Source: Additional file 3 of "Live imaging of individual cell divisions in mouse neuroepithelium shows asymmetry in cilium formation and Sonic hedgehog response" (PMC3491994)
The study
The authors develop ex vivo live imaging of slices of embryonic day 8.5 (E8.5) mouse neural tube, using fluorescent markers to follow dividing cells, primary cilia and the response to Sonic hedgehog.

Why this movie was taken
It is a test of a cilium marker in tissue, as no mouse line with a fluorescent cilium marker was available to the authors. Cultured E8.5 embryos were infected for about 18 h with a lentivirus carrying SsTR3-GFP (somatostatin receptor 3 fused to GFP, green), a marker of the ciliary membrane, then washed and imaged by confocal microscopy. The grey background appears to be a transmitted-light image (not stated). Single panel; the white arrow was added by the authors to point out GFP signal. The methods give z-stacks up to 8 µm deep (0.4 µm steps, 60× objective) every 10 min; the printed clock is small and seems to run from 0 to about 1 h 38 min, so the interval between movie frames is unsure. Scale bar 10 µm.

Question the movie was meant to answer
Where does SsTR3-GFP signal appear in the infected neural tube, what does it look like, and can it be followed over time?

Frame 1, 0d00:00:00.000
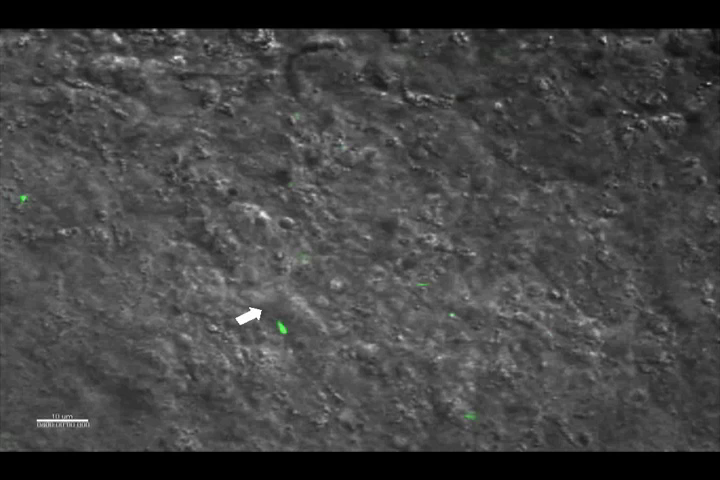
The E8.5 neural tube wall is a pseudostratified neuroepithelium, in which each progenitor spans the tissue and normally extends one primary cilium from its apical surface into the lumen. A centriole-derived basal body anchors the microtubule axoneme, and a diffusion barrier at the base helps keep the ciliary membrane distinct from the rest of the plasma membrane. Sonic hedgehog signalling depends on that compartment: ligand drives Patched out and lets Smoothened accumulate, changing Gli processing. SsTR3 is a receptor that is trafficked into cilia, so the GFP fusion should mark the ciliary membrane of infected cells. The test is whether it does so in living tissue and can be followed.

About 18 h of lentiviral exposure has left only a few cells visibly marked: a handful of small, separate SsTR3-GFP signals lie in otherwise unlabelled tissue, as expected from sparse infection or low expression. The arrowed signal is a tapered rod roughly 2.5–3 µm long, a size that suits a primary cilium, with no labelled cell outline around it. This suggests the receptor is concentrated in one compartment. Other signals are thin streaks or dots, possibly cilia seen at other angles, but vesicles or debris remain possible without an axonemal or basal body marker.

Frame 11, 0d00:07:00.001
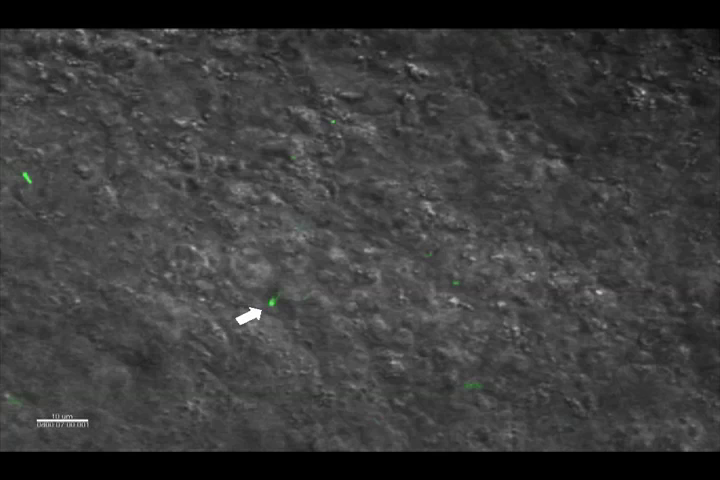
The labelled structures persist over seven minutes while the neuroepithelium shifts beneath the objective: most SsTR3-GFP signals move about 5–6 µm in nearly the same direction, so this is tissue or stage displacement, not migration of individual cells. The changed transmitted-light texture suggests that focus shifted too.

On top of that shared shift, the arrowed signal, assuming it is the same structure, has swung its long axis markedly and now has a bright end with a thin, faint tail. The signal at the far left, compact before, now lies as a rod about 2 µm long. That supports the earlier suggestion that some dots are cilia seen partly end-on, though a focus change could also do this. Neural progenitor primary cilia are generally considered non-motile, so the swing is probably passive, from fluid or movement of the apical membrane around the basal body. The tail could be a thinner distal shaft or a part leaving focus; growth or shedding cannot be inferred.

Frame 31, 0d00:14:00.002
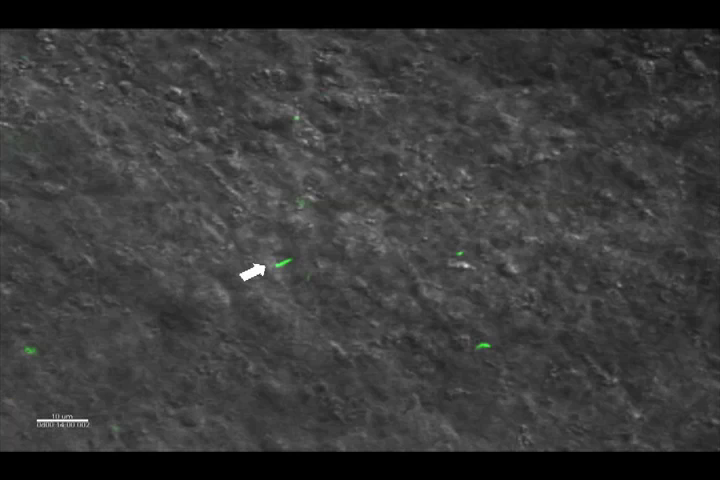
The cilium-like structures keep their SsTR3-GFP while the neuroepithelium continues to shift. Several signals, including the arrowed one, move together by about 7–8 µm, so this is again displacement of the whole tissue. The arrowed structure is now an evenly bright rod about 3 µm long, close to its starting length, and its long axis lies at a different angle. That favours its earlier faint tail having been part of the same shaft out of focus, rather than a thinner tip or a growing end.

The signal to its lower right sharpens from a dim smear into a bright, gently bent rod, as a flexible cilium coming into the focal plane might. The bright rod at the far left is missing from its expected position, with only a faint haze near there. Tilt or loss of focus is more likely than resorption. With seven minutes between clock readings, the path of any swing is unresolved.

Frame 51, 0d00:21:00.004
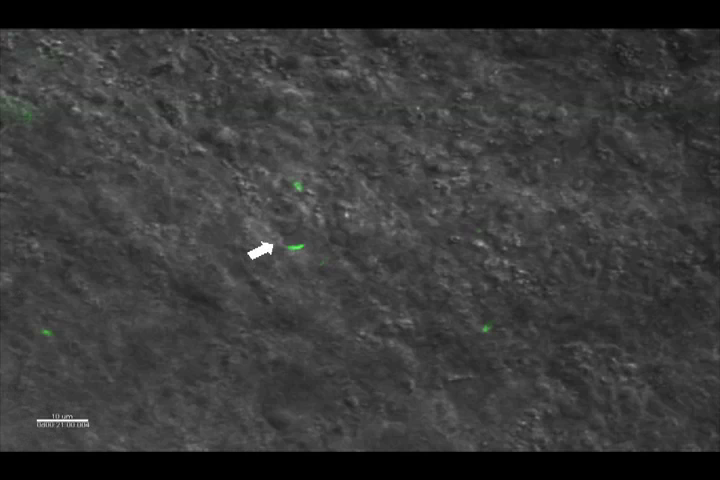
The SsTR3-GFP-bearing structures behave like flexible rods anchored to a moving epithelium. Most signals share a displacement of about 3.5–4.5 µm, so the tissue is still drifting, somewhat less than in the previous interval. The arrowed structure keeps its length of about 3 µm and its brightness, but its axis has rotated by just under 20° and the shaft is now gently curved. A bendable, membrane-covered axoneme pushed by fluid or by the apical surface could do this, and the steady length argues against resorption.

The bent rod at lower right has collapsed to a compact spot with a faint extension, while the weak signal above the arrowed one has brightened. Opposite changes in the same interval fit tilting and refocusing better than bleaching or a general loss of receptor from cilia. Two small dots have vanished, probably out of focus. The broad haze at far upper left, now stronger, is too diffuse for one focused cilium; it could be an out-of-focus expressing cell or autofluorescence.

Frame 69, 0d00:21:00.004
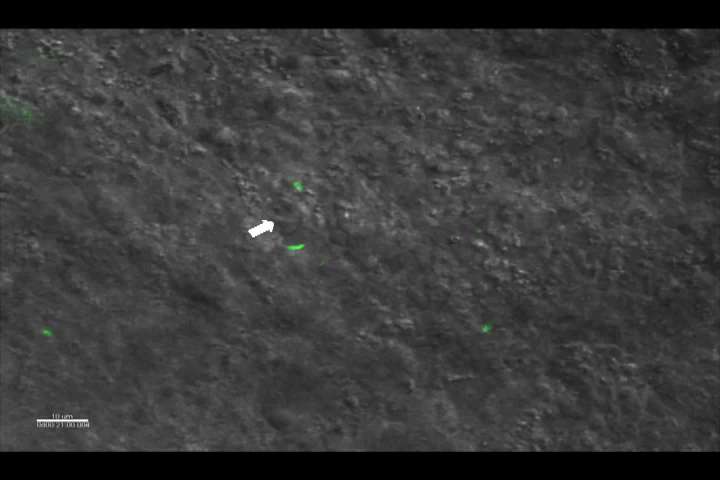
No biological time passes here: the clock stays at 21 min, and the neuroepithelium and every SsTR3-GFP signal, including the curved, roughly 3 µm rod, keep the same position and shape. The movie is holding one recorded time point, so this steadiness cannot count as evidence that the cilia are stable or the tissue has stopped drifting.

Only the authors' arrow moves, sliding gradually off the rod, probably toward where they place that structure at the next time point. The curved rod is therefore still the candidate cilium, even though the arrow no longer points directly at it. The clock readings so far suggest real sampling about every seven minutes, so faster bending or swinging of a cilium would go unseen between time points.

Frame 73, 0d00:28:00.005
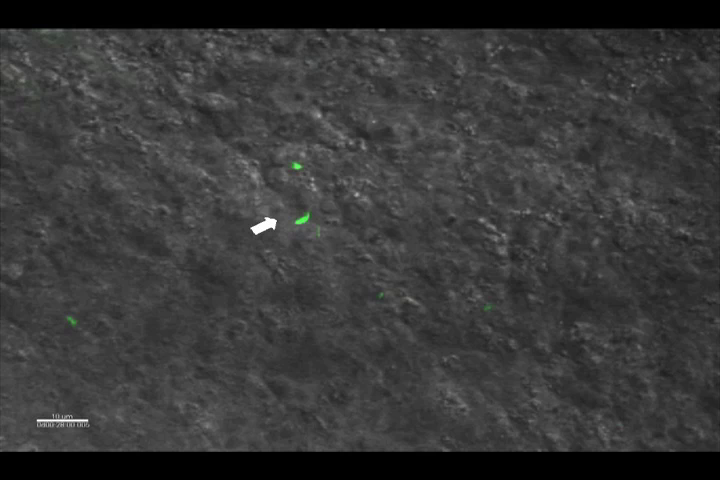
The neuroepithelium is deforming as well as drifting: its texture moves about 4–6 µm in broadly one direction, but its upper and lower parts slide sideways by different amounts. The upper and right-hand SsTR3-GFP signals shift about 4 µm, the arrowed rod and the faint neighbour beside it nearer 6 µm. The far-left signal takes a more sideways path than the nearby tissue, so it may have tilted or be a different structure. Neighbouring cilia shifting together suggests that their apical surfaces are being carried by local tissue strain, though cell rearrangement is possible.

The arrowed rod again lies beside the arrow, still about 3 µm long but swung roughly 25°, brighter and distinctly thicker, with one tapered end. A ciliary shaft should be narrower than the optical blur, and the signal here reaches the top of the display range, so this apparent width probably reflects saturation, tilt or movement during the z-stack, not true swelling. More receptor entering the cilium cannot be excluded.

The faint neighbour is now a thin streak about 2 µm long, a new dot appears about 20 µm away, and the right-hand signal and upper-left haze fade. These mixed changes again favour refocusing over general receptor gain or loss.

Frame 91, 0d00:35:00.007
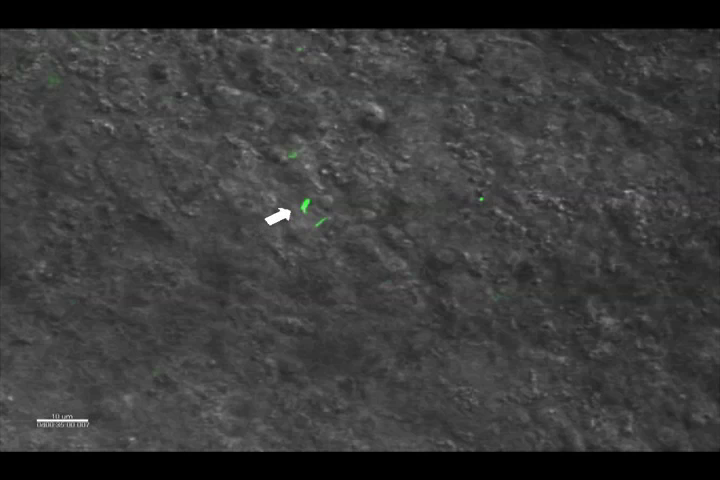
The two closest SsTR3-GFP structures now look like separately anchored cilia. They stay about 4 µm apart, a plausible spacing for the apical surfaces of adjacent progenitors, and with the signal above them they share a displacement of only about 2–3 µm, so tissue drift has slowed here. Yet their shafts turn independently: the arrowed rod, still about 3 µm long, swings roughly 30° and curves slightly at one end, while its thin neighbour turns about 50°, apparently the opposite way. Rotation of the whole tissue or a uniform current would not easily do this. Local fluid movement or separate shifts of each apical surface is more likely, though seven-minute sampling hides the path.

The neighbour has also brightened and extended from about 2 to 3 µm, probably by coming flatter into focus rather than by axoneme growth. The far-left signal disappears, the lower-right one fades to a barely visible smear carried with the tissue, and a sharp dot appears elsewhere on the right, while transmitted-light texture changes widely, again favouring refocusing over loss of cilia.

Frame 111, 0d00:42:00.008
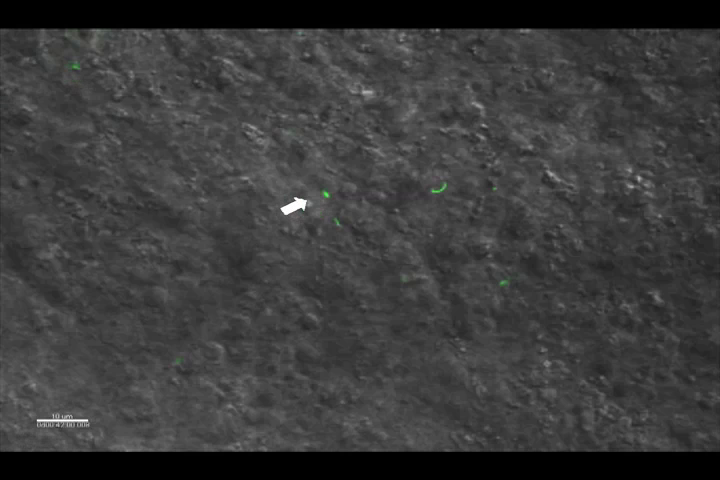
The tissue keeps drifting, and both adjacent candidate cilia now project shorter. The arrowed SsTR3-GFP structure, about 3 µm long before, is a compact spot of roughly 1.5 µm, while its neighbour is a dimmer streak of about 2 µm turned close to 90°. Tilting toward the optical axis, or part of each shaft leaving the imaged depth, is the simplest explanation; resorption or tip shedding would need later frames to show lasting loss. Their centres now lie nearly 6 µm apart instead of 4 µm, because the shafts reoriented or the apical surfaces separated.

A crescent-shaped rod, 3.5–4 µm along its curve, appears to the right, where no clear signal lay before. Its shape suits a flexible cilium lying flat in focus, and an existing one refocused is likelier than one assembled within seven minutes. Other signals shift about 3.5–5 µm together. The upper-left haze, if the same structure, has sharpened to a small spot, so an out-of-focus cilium is more plausible than I allowed earlier.

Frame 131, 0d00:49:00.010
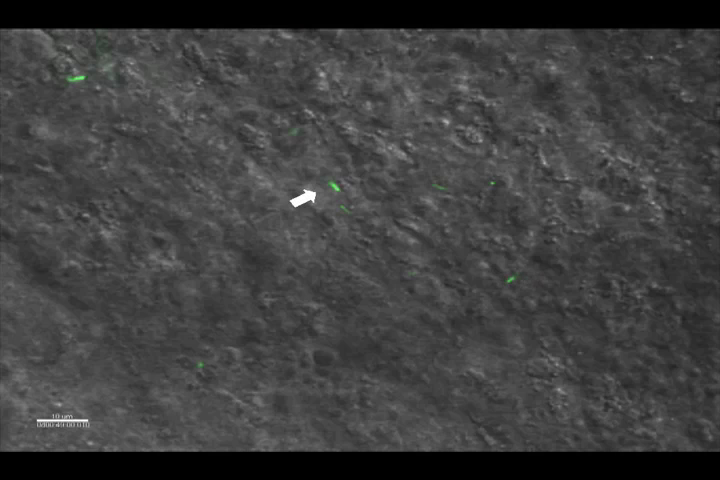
The arrowed cilium-like structure has not been resorbed: its SsTR3-GFP again fills a bright rod of about 2.5–3 µm after shortening to a spot. Regaining its usual length within seven minutes fits a shaft tilting back into the imaged depth much better than disassembly and rapid regrowth. Its neighbour, still about 2 µm, has turned roughly 20° and lies nearly parallel, about 5 µm away, so part of their apparent separation last time came from shaft orientation.

The crescent is now a faint, nearly straight streak. A curved, flexible cilium seen edge-on or partly out of focus would look like this, though true straightening is possible. The upper-left spot has become a bright rod over 3 µm long, strengthening the view that it is a cilium.

The tissue no longer drifts uniformly: left-hand signals move down or sideways while central and right-hand ones move mostly upward, suggesting a slight slice rotation of a few degrees plus local strain.

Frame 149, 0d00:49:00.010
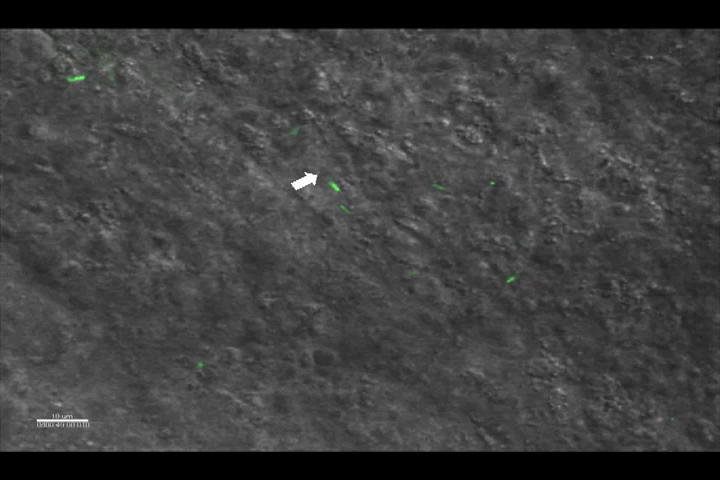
The neuroepithelium shows no new biology here, because the movie is holding the same recorded time point at 49 min. Every SsTR3-GFP signal, including the arrowed rod, its thin parallel neighbour and the faint straightened streak to their right, keeps its place, angle and brightness, and the tissue texture is unchanged. This stillness says nothing about whether the cilia have stopped swinging or the tissue has stopped drifting.

Only the authors' arrow moves, sliding steadily about 3.5 µm past the rod. As in the earlier hold, it is probably heading for where they place the same structure at the next time point, which would mean that the central tissue keeps drifting in that direction. That is a guess until the next recorded image. The rod of about 2.5–3 µm remains the candidate cilium to follow, even though the arrow no longer points straight at it.

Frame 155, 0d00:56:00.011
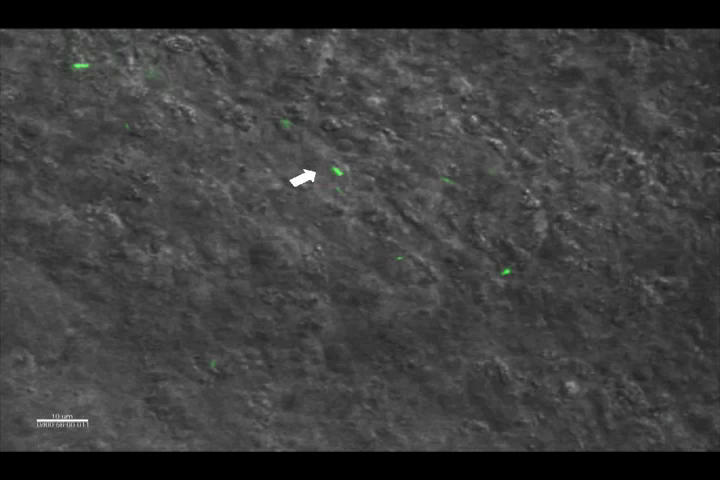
The arrowed candidate cilium keeps its orientation while its apical surface is carried along. Its SsTR3-GFP rod, still about 2.5 µm long, moves roughly 3 µm but turns by no more than about 10°, far less than its earlier swings. A shaft pushed irregularly by fluid or apical movement could do this, although a swing and return within seven minutes would be missed. The rod now lies beside the arrow's waiting position, confirming that the arrow had been moved ahead to the next time point.

Its neighbour dims and shortens to about 1–1.5 µm, and the two centres now lie nearer 4 µm than 5 µm apart. Tilt or partial loss of focus can explain both, since a faint signal farther down sharpens at the same time.

Displacements of about 2–4 µm point in different directions: the lower-left signal moves sideways, the lower-right rod the opposite way and upward. The slight slice rotation I suggested earlier does not explain this interval alone; local strain or separate ciliary tilting must contribute. The upper-left rod stays near 3 µm, with no sign of resorption.

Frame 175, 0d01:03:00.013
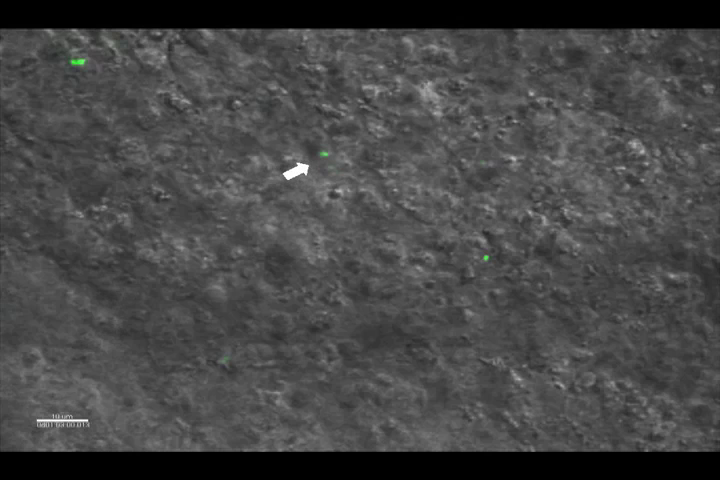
The neuroepithelium is shearing as well as apparently shifting in depth, carrying much of the marked cilium population out of the imaged volume. Its lower-left part slides about 2.5 µm one way while the central tissue around the arrowed rod moves about 1.5 µm the other way and 3 µm upward. Five weak SsTR3-GFP signals disappear together and the arrowed rod's neighbour is reduced to a trace about 3–4 µm away, while the transmitted-light texture changes widely. Bleaching or a general loss of receptor from cilia is unlikely, because the upper-left rod becomes brighter and thicker at nearly 3 µm.

The arrowed structure shortens from about 2.5 to 1.5 µm and turns roughly 20–25°, and the lower-right rod shrinks to a dot of about 1 µm. Both probably tilted toward the optical axis or partly left focus; the arrowed one recovered from a similar shortening earlier, so resorption is not the first choice.

These two move about 4–4.5 µm in the same direction and stay about 37 µm apart. The lower-left signal moves toward them exactly as the tissue around it does, so it is carried by the shear and did not turn on its own. The upper-left rod moves only about 1 µm.

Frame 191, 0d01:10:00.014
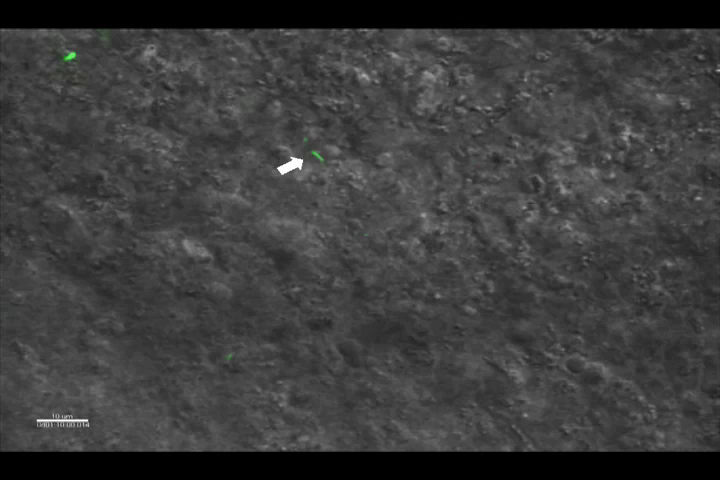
The neuroepithelium carries the pair of marked cilia together, and they probably exchange visibility. The tissue around them moves nearly 3 µm to the left and 2.5 µm upward. The arrowed cilium, carried that way, would arrive at the faint dot that now lies about 4 µm up and to the left of the rod; its neighbour, last seen as a trace, would arrive at the rod itself. Both fit to within about 1 µm. The thin SsTR3-GFP rod of about 2.7 µm beside the arrow is therefore more likely the neighbour tilted flatter into focus, and the dot the former arrowed cilium seen end-on or mostly out of focus.

The alternative is one cilium that lengthened from about 1.5 to 2.7 µm and turned roughly 30°, moving hardly more than 1 µm. It would then have gone about 3 µm against the surrounding tissue, which a swing about its base could only partly supply. The arrow shows only which structure the authors chose. Either way, tilting explains the changed length better than axoneme regrowth in seven minutes.

The lower-left tissue and its weak signal hardly move, so the strain continues. The upper-left rod shifts nearly 2 µm, tilts and stays bright. The lower-right dot vanishes while the transmitted-light texture changes widely, so loss of focus is likelier than disassembly.

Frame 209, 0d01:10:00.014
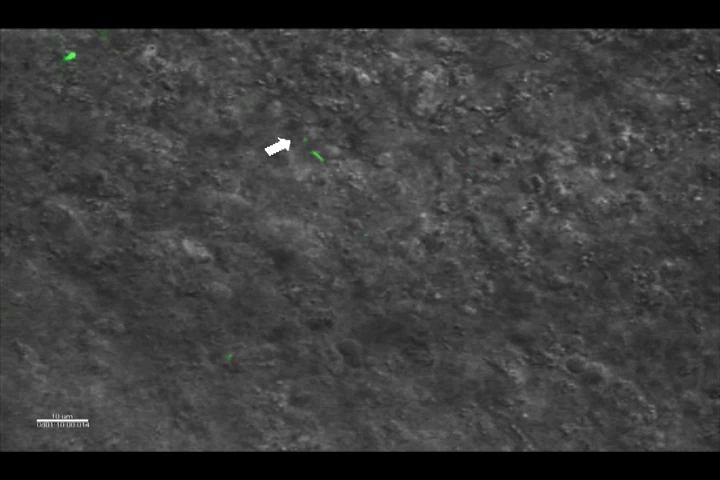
The neuroepithelium shows no new biology here, because the movie is again holding one recorded time point, at 1 h 10 min. The thin SsTR3-GFP rod of about 2.7 µm, the faint dot beside it and the bright upper-left structure keep their position, angle and brightness, and the tissue texture is unchanged. This stillness is not evidence that the cilia or tissue have come to rest.

Only the authors' arrow moves, sliding steadily about 4.5 µm up and to the left. After the hold at 49 min, the arrowed rod appeared beside the arrow's waiting position, so a similar shift of the central tissue is the likeliest prediction. The arrow now also sits beside the faint dot, much as it sat beside the rod before. That proximity may be coincidental and does not settle which of the two is the cilium followed earlier; the next recorded image may help.

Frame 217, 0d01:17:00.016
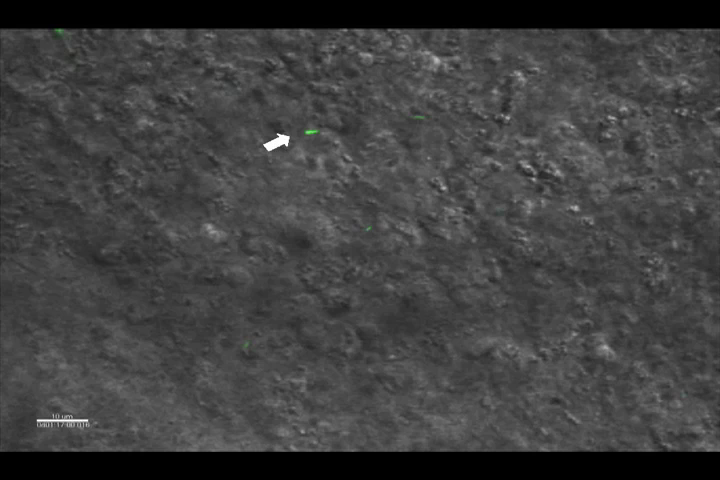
The neuroepithelium carries its marked cilia upward again, and the structure beside the arrow still holds its SsTR3-GFP, as a bright rod of about 2.5 µm. The tissue around it moves about 3.5 µm, mostly upward. The thin rod seen last time, carried that way, would arrive about 1 µm from this one, whereas the faint dot would miss it by about 3 µm. It is therefore probably the same rod, turned by roughly 40° at nearly constant length, as expected of a passively reoriented shaft. If that rod was the neighbour, as the last displacement suggested, the authors' arrow now follows the neighbour and the cilium marked earlier is out of view.

The tissue is still shearing: its lower-left part moves about 4 µm up and to the right, taking the weak signal there with it, while the central part moves up and slightly left. The small central signal moves little more than 1 µm, and the upper-left structure probably about 5 µm up and left, reaching the field edge. A streak of about 2 µm appears to the right as tissue texture changes, suggesting an existing cilium came into focus; the upper-left loss of brightness is not evidence of receptor loss.

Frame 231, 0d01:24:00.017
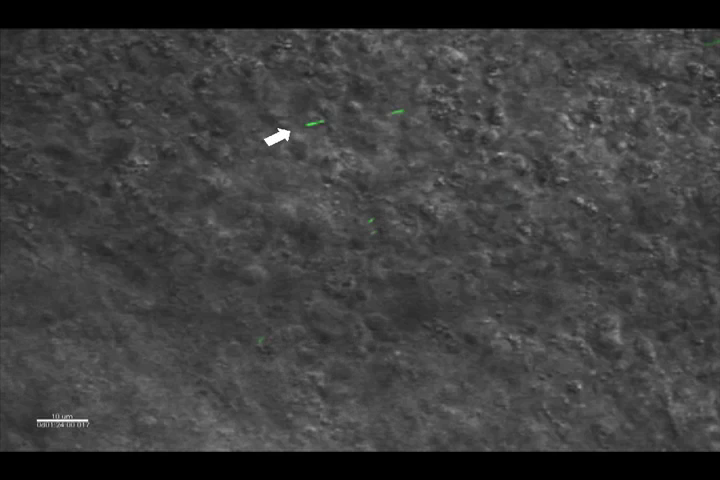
The arrowed candidate cilium now shows more of its length, keeping its SsTR3-GFP while the signals around it show only modest upward movement. The rod shifts only about 1.5–2 µm and turns by roughly 10°, but extends from about 2.5 to nearly 4 µm, with a bright main shaft and a thinner, dimmer end separated by a slight step. A flexible cilium lying flatter, with part of its shaft leaving focus at a bend, could look like this. A second cilium overlapping it end to end, perhaps the other member of the earlier pair, is also plausible. Axoneme growth of about 1 µm in seven minutes would be unusually fast.

The small central signal also moves about 1.5 µm upward, with a faint dot now below it, while the lower-left one moves about 3 µm mostly sideways, carried with its tissue. The streak to the right brightens and lies about 4.5 µm nearer the arrowed rod, but the tissue there appears to shift only about 1 µm. It may therefore be a different cilium come into focus, or the same one swung over. Another faint rod of about 3 µm appears at the far upper-right edge. Local strain with refocusing remains the best account. The upper-left structure has disappeared at the field edge, probably carried out of view.

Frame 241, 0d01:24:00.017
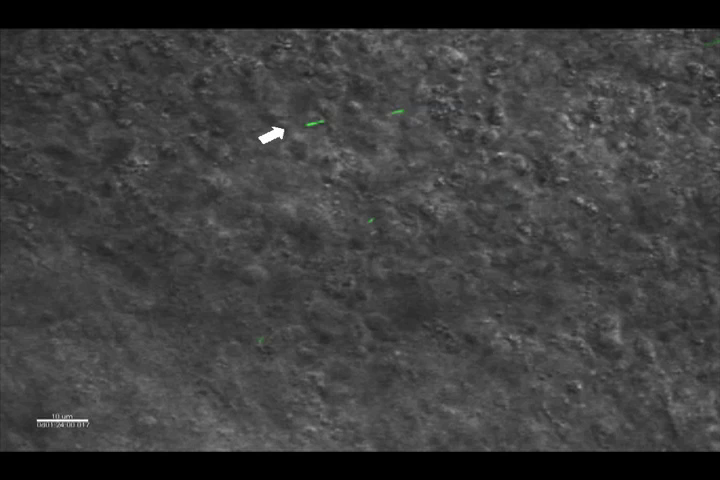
The neuroepithelium shows no new biology here, because the movie is holding the recorded time point at 1 h 24 min. The arrowed SsTR3-GFP rod of nearly 4 µm, the streak to its right and the lower-left signal keep their positions and angles, and the tissue texture does not change. The dot below the small central signal almost fades out, but with no new recording this is probably video compression, not receptor loss or a cilium tilting away.

The step between the rod's bright shaft and its dimmer end persists only because the same image is being shown again, so it cannot yet separate one bent cilium from two lying end to end. Renewed separation of the two parts at a later time point would favour two cilia.

Only the authors' arrow moves, by about 1.2 µm up and to the left. As in earlier holds, it probably anticipates further drift of the local tissue in that direction.

